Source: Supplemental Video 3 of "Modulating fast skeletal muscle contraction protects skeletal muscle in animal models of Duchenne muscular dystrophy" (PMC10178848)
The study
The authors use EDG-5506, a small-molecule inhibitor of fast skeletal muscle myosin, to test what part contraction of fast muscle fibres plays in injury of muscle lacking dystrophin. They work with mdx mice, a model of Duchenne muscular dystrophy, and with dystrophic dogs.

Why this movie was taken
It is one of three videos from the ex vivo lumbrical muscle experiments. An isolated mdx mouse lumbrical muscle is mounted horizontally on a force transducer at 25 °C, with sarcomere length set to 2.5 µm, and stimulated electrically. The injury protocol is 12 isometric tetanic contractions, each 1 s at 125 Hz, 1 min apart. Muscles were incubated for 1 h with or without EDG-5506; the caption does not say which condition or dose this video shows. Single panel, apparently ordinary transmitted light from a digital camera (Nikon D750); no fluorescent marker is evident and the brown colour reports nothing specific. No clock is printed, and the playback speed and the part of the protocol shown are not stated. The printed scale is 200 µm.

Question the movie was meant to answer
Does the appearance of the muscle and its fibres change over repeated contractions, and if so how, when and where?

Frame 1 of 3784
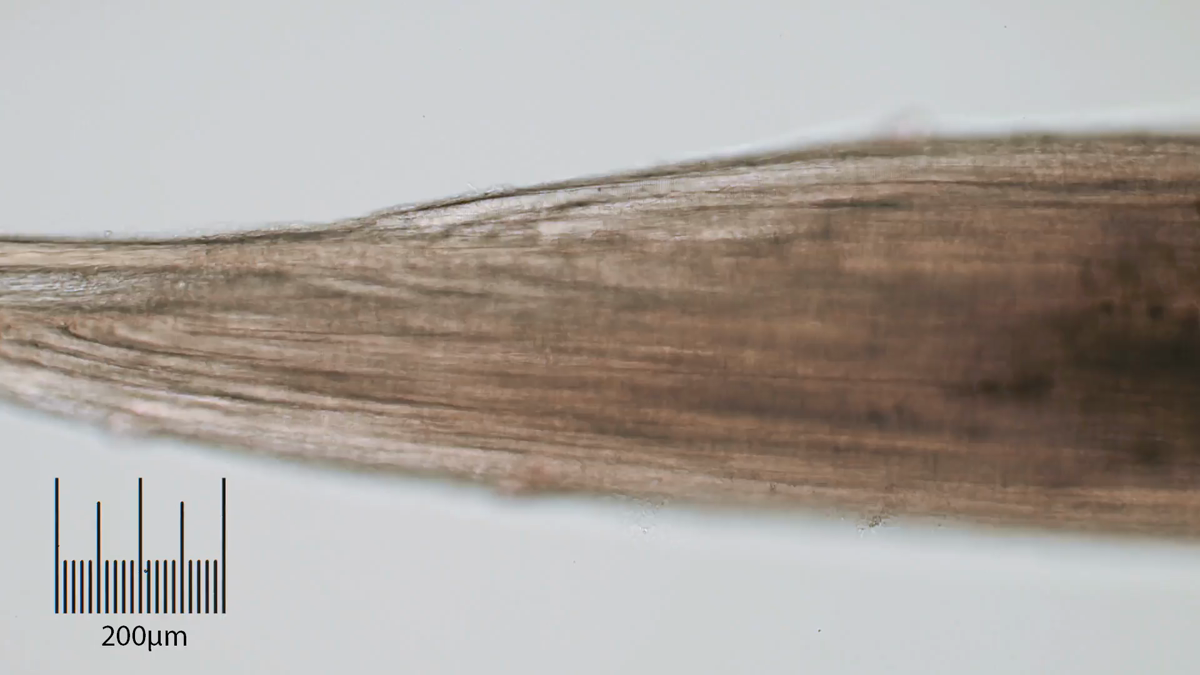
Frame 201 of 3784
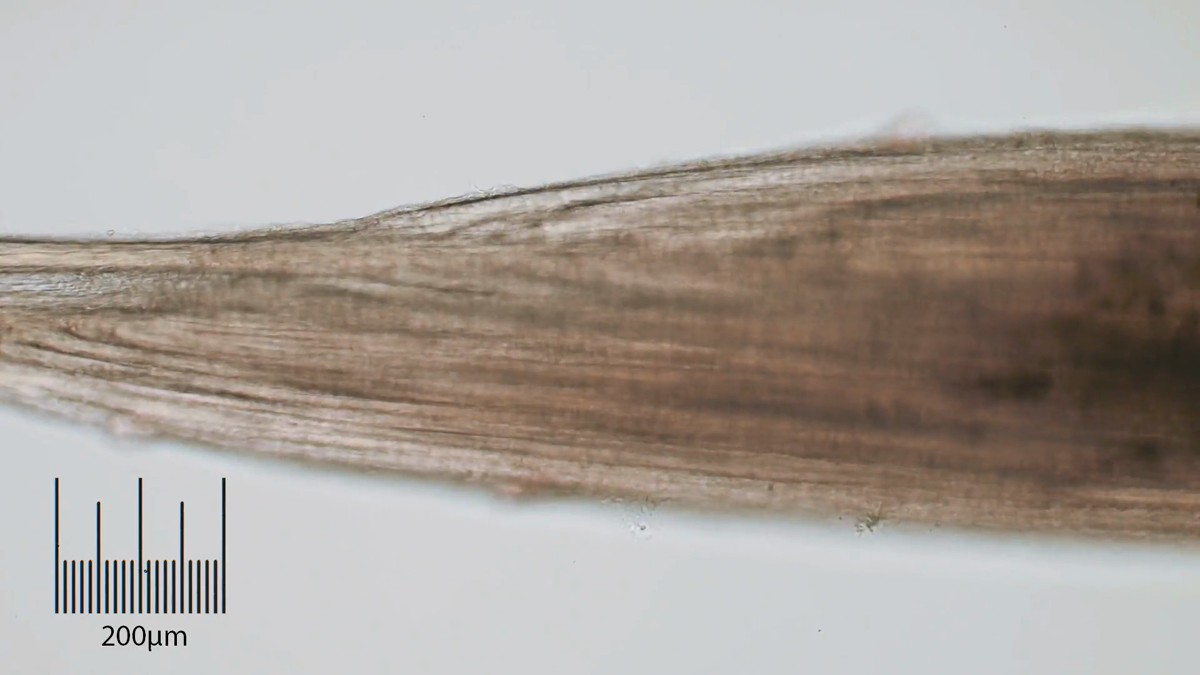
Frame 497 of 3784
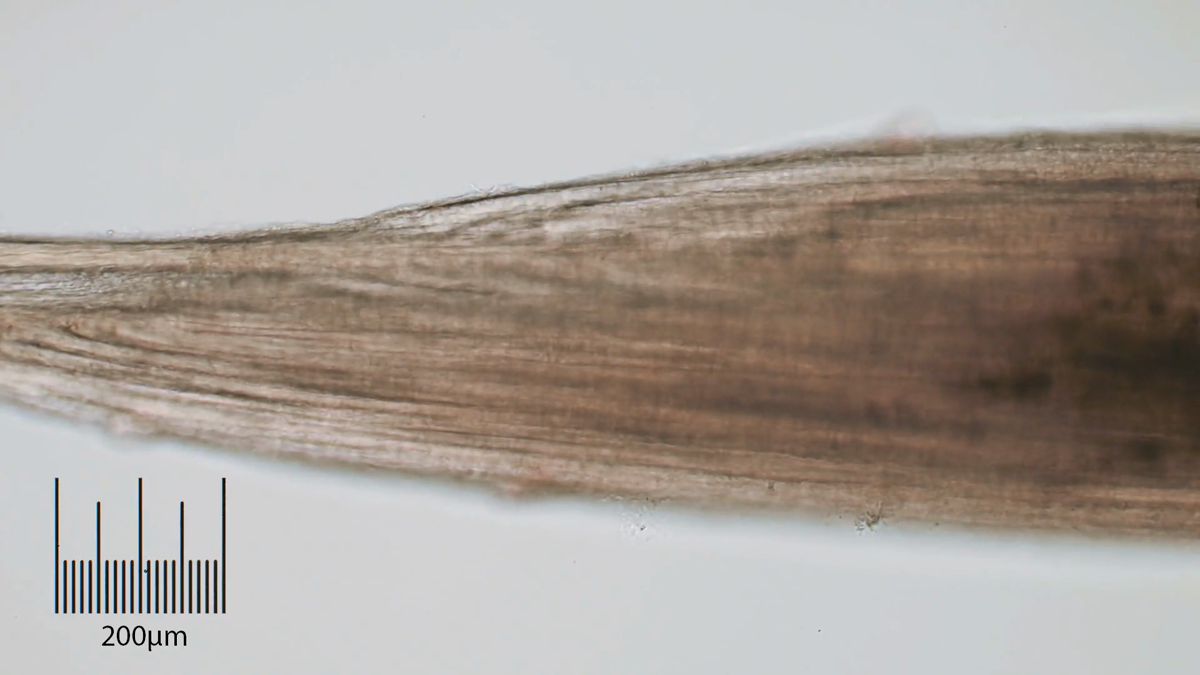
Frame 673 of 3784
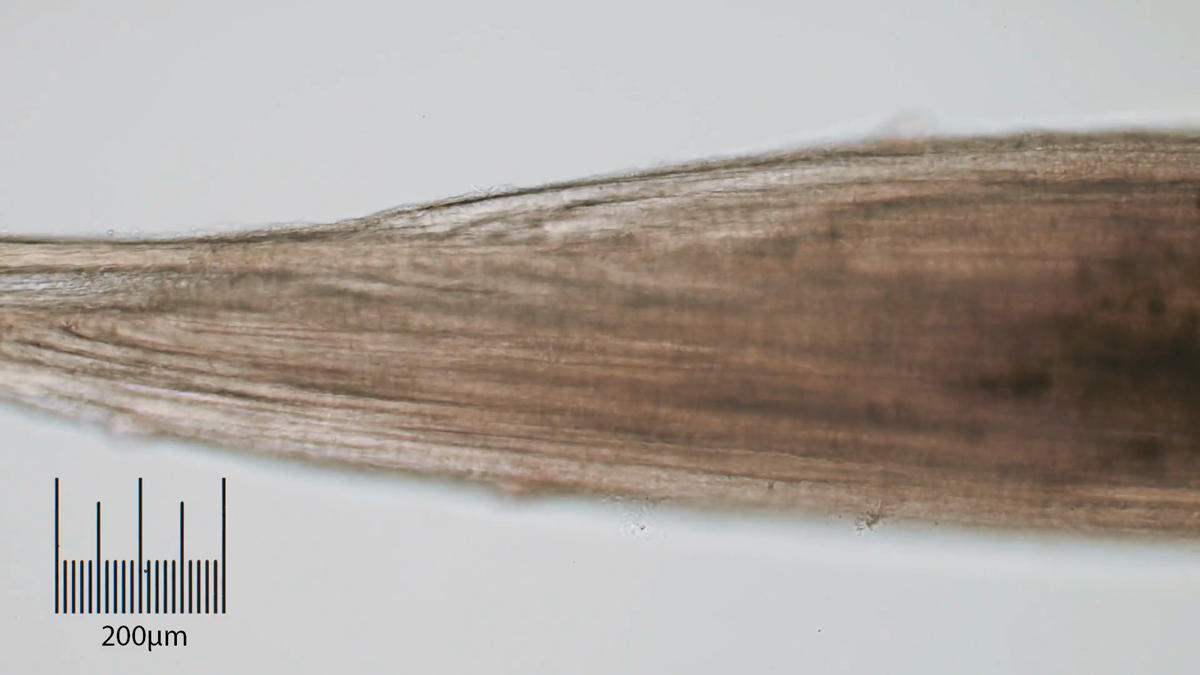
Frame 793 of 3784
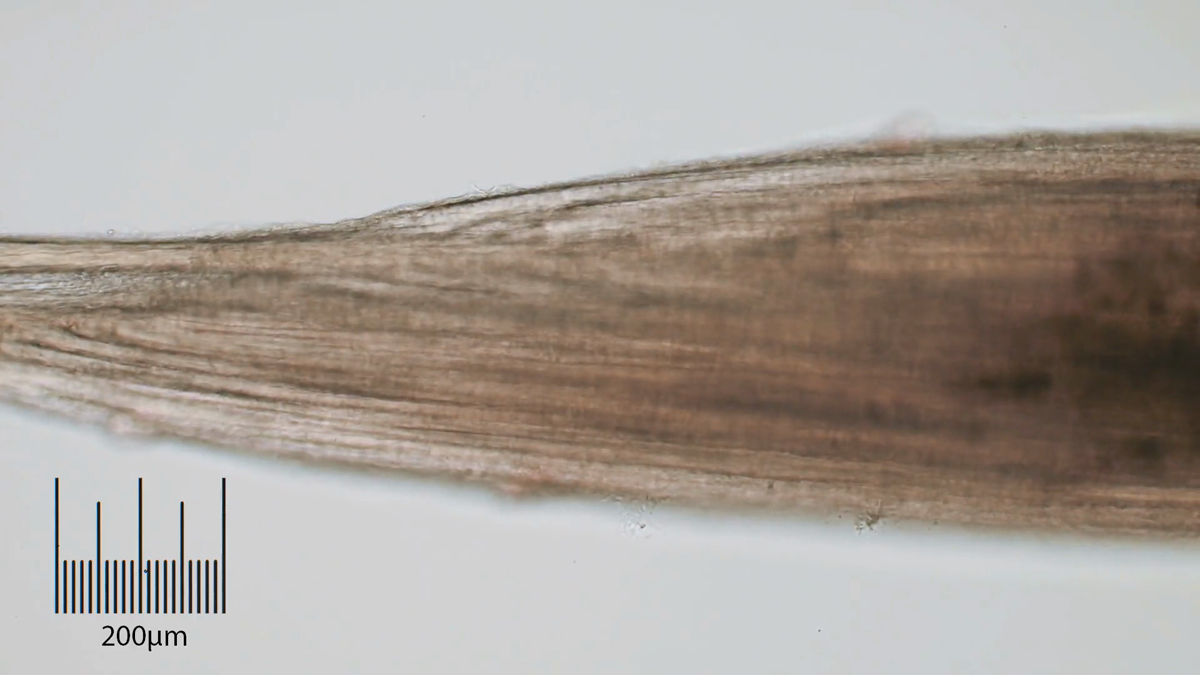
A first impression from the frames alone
About 20 regular tetani leave no clot or retracted fibre while movement is largely kept. Seen: brief bulges recur about every 180 frames from about 183 to 3606. The fibre courses and dense patches at frame 3777 match those after the first contraction. At matching phase the margin moves only about 10% less near frame 3424 than near 365. Known: muscle lacking dystrophin is prone to contraction injury, and in Supplemental Video 1 of the same study a clot was visible after about five contractions on a similar rhythm. Inference: this muscle stays below the threshold for collapse well beyond the stated 12 contractions, while still contracting visibly. If it was treated, a partial cut in fast-myosin force may prevent visible injury without abolishing movement. The condition, force and membrane leakage are not shown, and only one end is in view.

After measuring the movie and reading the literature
Muscle survives 20 contractions without forming clots
One isolated muscle lacking dystrophin was filmed through 20 contractions and showed no clotted or torn-back fibres in view, while another muscle in the same study began clotting after about five; this matches the drug effect the paper itself reports.

What cannot be tested here comes first: the movie has no label for drug or dose, no force trace and no dye. Cause and mechanism therefore rest on the paper.

Muscle lacking dystrophin is injured by its own contractions. In the isolated mdx lumbrical, damaged fibres take in calcium, over-contract and collapse into visible clots. The first reader noted that the muscle in this movie contracts about 20 times without doing so.

That is correct for the one muscle and the one end in view. I counted 20 contractions, frames 183 to 3606; a further small jump at 3522 is a camera exposure step. Enlarged rest views at eight times show the same fibre lines, dark patches and debris and no clot. A measure of edges running across the fibres, where clots show, stays at about 0.1% of the muscle area throughout. The same measure rises to 2.8% in the clotting movie, Video 1, and stays at or below 0.1% in Video 2 after the first contraction. A less specific measure of texture change is less tidy: it reaches 4.8% here and 22% in Video 2, which has no visible clots.

Movement is mostly kept. The lower margin bulges 15.7 px at the first contraction, 14.5 px at the second and 12.8 px at the nineteenth, a fall of 12-18%. The weak-looking contractions are caught in relaxation because only every seventh frame was sampled. Bulge is not force.

So of the three movies, one clots (first clot visible after contraction 5) and two do not. The likely reading, by inference, is that Videos 2 and 3 show treated muscles. The plotted vehicle muscles all have clots, and treated ones have 0 to 2. An untreated muscle that escaped is possible but unlikely. A few clots outside the view or deep in the dark belly cannot be excluded.

The paper already makes this point and cites these videos for it: the drug "completely prevented clot formation". It adds force and calcium over 12 contractions and three later ones, and argues that full immobilization is not required. Earlier work protected dystrophic zebrafish by complete immobilisation with another myosin inhibitor. What is left over is that the videos run to 20 contractions where the Methods describe 12. From single unlabelled muscles, that adds little. The observation is real, and it is the published result.

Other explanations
1. Untreated muscle that happened to escape. For: vehicle force loss is very variable (Figure 3D), several keeping about 90%. Against: none of the roughly six vehicle points that can be told apart in Figure 3H is at zero (caption n = 8-12). About 4%.
2. Wild-type muscle. Against: the videos are cited for clotting in mdx muscle. About 2%.
3. Clots out of view or hidden in the thick, dark belly. Only one end is seen. Damage on the scale of Video 1 within view is excluded; a few deep or distant clots are not. About 10% for any hidden clot.
4. Kept bulge is not kept force. The 12-18% fall could be fatigue, settling or mild injury, and bulge was not calibrated to force. Unresolved.

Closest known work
PMC10178848 (source paper, opened): same preparation and same result, with group clot counts, force and calcium. Left over: only that the filmed series is 20 contractions rather than 12.
PMC4633184 (opened, passages): the myosin inhibitor BTS fully immobilised dystrophin-deficient zebrafish larvae and reduced structural damage. Same idea; differs in complete immobilisation and in animal.
The lumbrical clotting model is credited to the paper's reference 31, which my searches did not find and which was not opened.

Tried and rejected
Alternating strong and weak contractions: sampling every 7th frame. Extra event at frame 3522: exposure step. Registered texture change as a clot count: not specific, since clot-free Video 2 reaches 22%; replaced by the cross-fibre edge measure. Reading dose from bulge size at contraction 1 (15.7 px here, 35.2 px in Video 2, 27.1 px in Video 1): one muscle per movie with different shape and mounting.

